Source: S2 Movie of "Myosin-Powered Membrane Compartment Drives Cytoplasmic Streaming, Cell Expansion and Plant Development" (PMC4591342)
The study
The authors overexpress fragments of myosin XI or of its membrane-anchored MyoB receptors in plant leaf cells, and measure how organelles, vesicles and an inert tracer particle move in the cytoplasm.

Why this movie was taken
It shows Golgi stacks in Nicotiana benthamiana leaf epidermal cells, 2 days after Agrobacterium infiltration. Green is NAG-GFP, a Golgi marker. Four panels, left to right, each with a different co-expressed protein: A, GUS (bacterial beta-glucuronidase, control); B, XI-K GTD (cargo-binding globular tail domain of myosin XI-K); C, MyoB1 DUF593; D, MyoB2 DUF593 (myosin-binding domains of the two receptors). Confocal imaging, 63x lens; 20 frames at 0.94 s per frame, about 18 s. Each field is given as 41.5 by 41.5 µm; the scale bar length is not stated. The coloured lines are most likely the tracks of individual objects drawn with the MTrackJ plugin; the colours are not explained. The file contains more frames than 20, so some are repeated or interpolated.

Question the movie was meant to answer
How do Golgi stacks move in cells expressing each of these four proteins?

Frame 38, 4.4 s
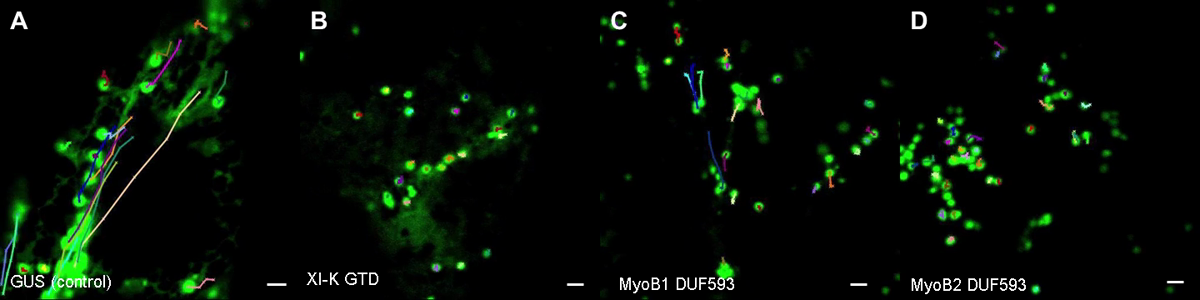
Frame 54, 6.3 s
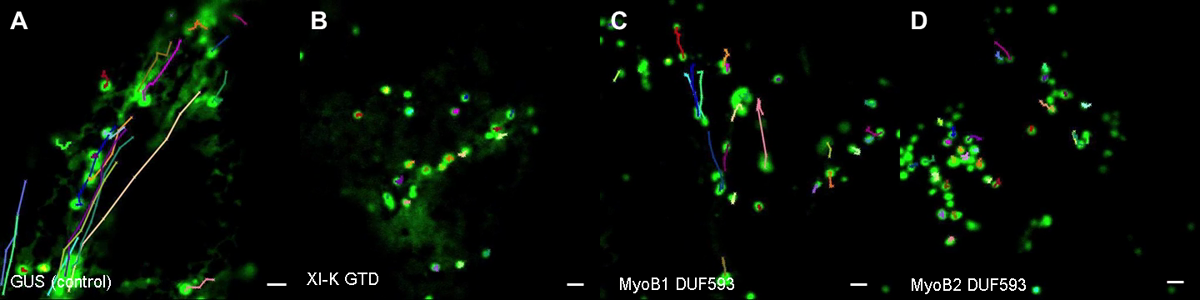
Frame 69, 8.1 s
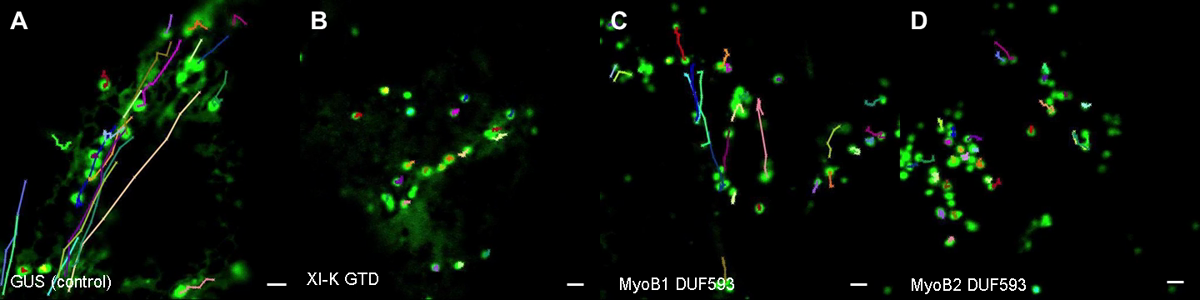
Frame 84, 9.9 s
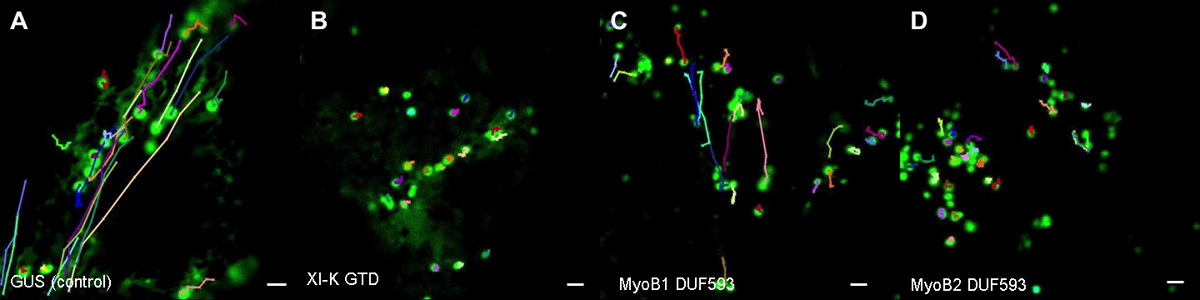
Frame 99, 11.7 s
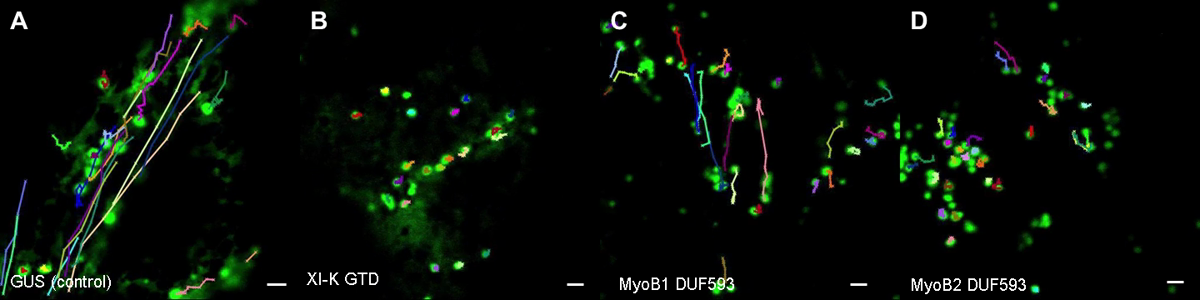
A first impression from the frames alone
A stalled control stack moves back along its own path, against the stream. The stack runs with the stream from 0 to about 4 s and stops near 5.6-6.3 s. By about 9.9 s it has moved roughly 2 µm back toward the stack behind it, and it then stays near that position. The notes called this wobble, but it is a net reversal that shortens the file's front gap, by roughly 1 µm from the close-ups. It begins as the first convoy is leaving. Inference: the stack may be linked elastically to ER or to a parked neighbour, stretched while driven and pulled back when drive is lost. A reverse-oriented actin filament or local backflow could do the same. Optical tweezers already support Golgi-ER tethers, but recoil after natural motor-driven motion would be a way to read tether stiffness without tweezers.

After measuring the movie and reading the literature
One parked Golgi stack backs up 2.8 µm
In one control leaf cell, one Golgi stack that had slowed almost to a halt beside a streaming strand moved about 2.8 µm back the way it came while some nearby material also shifted back by smaller amounts; the movement is seen once, and whether a tether, a motor or a local shift of the cytoplasm caused it is untested.

The decisive tests could not be run: there is no ER or actin channel, no tracer in this cell and only 0.94 s sampling. What follows is one stack in one control cell.

In that cell a bright clump of Golgi streams along a thick strand, leaving a few stacks parked beside it. The front one creeps downstream, reaches its furthest point at frame 66 (about 7.5 s), then travels 2.8 µm back in three successive images and stays near its neighbour. Five other slow stacks moved only 0.7-1.5 µm over as many intervals. The disc is isolated throughout, the authors tracked it as one object, images are in order, and parked stacks at the bottom left stay put. The observation is seen, later and larger than first described.

The cause is not seen. The return was nearly constant at 1.1 µm/s and then stopped, fitted better by a line than an exponential (SSE 0.19 against 0.45), and this is the mean Golgi speed in control cells. That leans towards a motor or moving actin, but rests on three points and on fits chosen afterwards. Other measurements lean the other way. The second stack moved about 1 µm upstream, the ER patch beside the file about 0.5 µm and a stack further up about 0.45 µm, so part of the neighbourhood shifted too. This suits a shortening shared strand or a local backflow. Against both, the third stack did not move along the axis, and other nearby stacks went on downstream. Against a single elastic release, the second stack started while the front one was still creeping forward. I put recoil, alone or through a shared strand, at about 30%, the specific shared-strand case at 20%.

In this movie, 1 of 167 automatic tracks reversed by more than 2 µm. Smaller reversals were commoner in the control (13 of 43) but many are clumps or doubtful identities. In the other movies, 0 of 2 gave a verified counterpart, though both show short back-steps; neither shows Golgi.

The paper averages speed and does not discuss returns; Figs 1, 2 and 7 were viewed. The nearest opened paper, PMC5853478, shows Golgi-ER tethering and group movement under tweezers. Runs, pauses and turnarounds are also known. What is left as new is one natural return with undecided cause, in an open-literature search that missed older stop-and-go work.

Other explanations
1. Elastic recoil of a tether or shared strand, about 30% (inference). For: it goes back along its own path; S2 also moved and held 0.37-0.42 of the S1-S3 distance (frames 59-105); nearby ER shifted about 0.5 µm upstream; it began as the bright clump was leaving. Against: no fast-first relaxation; S2 started while S1 still crept downstream; the S2 fraction was 0.46-0.53 before frame 59 and 0.31-0.45 later, so even shortening is not constant over the whole movie.
2. Local backflow, about 15%. For: S2, the adjacent ER patch and the upper-left stack all moved upstream by 0.45-1.1 µm. Against: S3, between them, did not move along the axis; S1 moved several times further; the magenta-tracked stack and S4 moved downstream meanwhile. No tracer in this cell.
3. Random jiggle, about 5%. Against: 2.88 µm versus 0.7-1.5 µm in five slow stacks. For: S4 gave an apparent 1.7 µm sideways out-and-back, identity uncertain.
4. Artefact or identity change, about 5%. Against: isolated disc, ordered images, one authors' track. Focus change is not excluded.

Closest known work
Nearest opened paper: PMC5853478 (passages). Optical tweezers show Golgi tethered to ER in Arabidopsis leaf cells under latrunculin B; ER follows the pulled Golgi, and neighbouring Golgi can move together in clusters or chains. Same: mechanical Golgi-ER and Golgi-Golgi links. Differs: force is imposed; no recoil measurement in the passages read. Left as new: only one example of a return after natural motion, cause unknown.
PMC4809892 (opened, passages): review; pulled Golgi remodel ER, which may be anchored at the plasma membrane.
PMC13680970 (opened, passages): N. benthamiana Golgi runs and pauses, pauses treated as diffusive wiggling; hitchhiking and hydrodynamic flow discussed. No return after a run in the passages read.
PMC3953408 (opened, passages): mitochondria turn around on circular actin bundles in root hairs; different organelle and cell.
PMC8514473 (not opened): abstract says myosin XI-K is recruited to Golgi by a MyoB receptor.
Stop-and-go Golgi movement (Nebenführ 1999) is recalled only; search did not return it.

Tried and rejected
First centroid tracker was distorted by track lines and replaced by masked fits. First reversal search missed the known event and was dropped; the revised search recovered it at 2.78 µm. That search gave reversals of at least 1 µm in 13 of 43 (A), 2 of 23 (B), 4 of 48 (C) and 2 of 53 (D) automatic tracks; only 1 of 167 exceeded 2 µm. These tracks include fragments, clumps and swaps, and only 7 hits were viewed, so no base rate is claimed. My earlier statement that ER beside the file showed no matching shift was too strong and is withdrawn: it netted about 0.5 µm upstream. Stated scale accepted: stacks measure about 1.1 µm wide; the bar length is unknown.

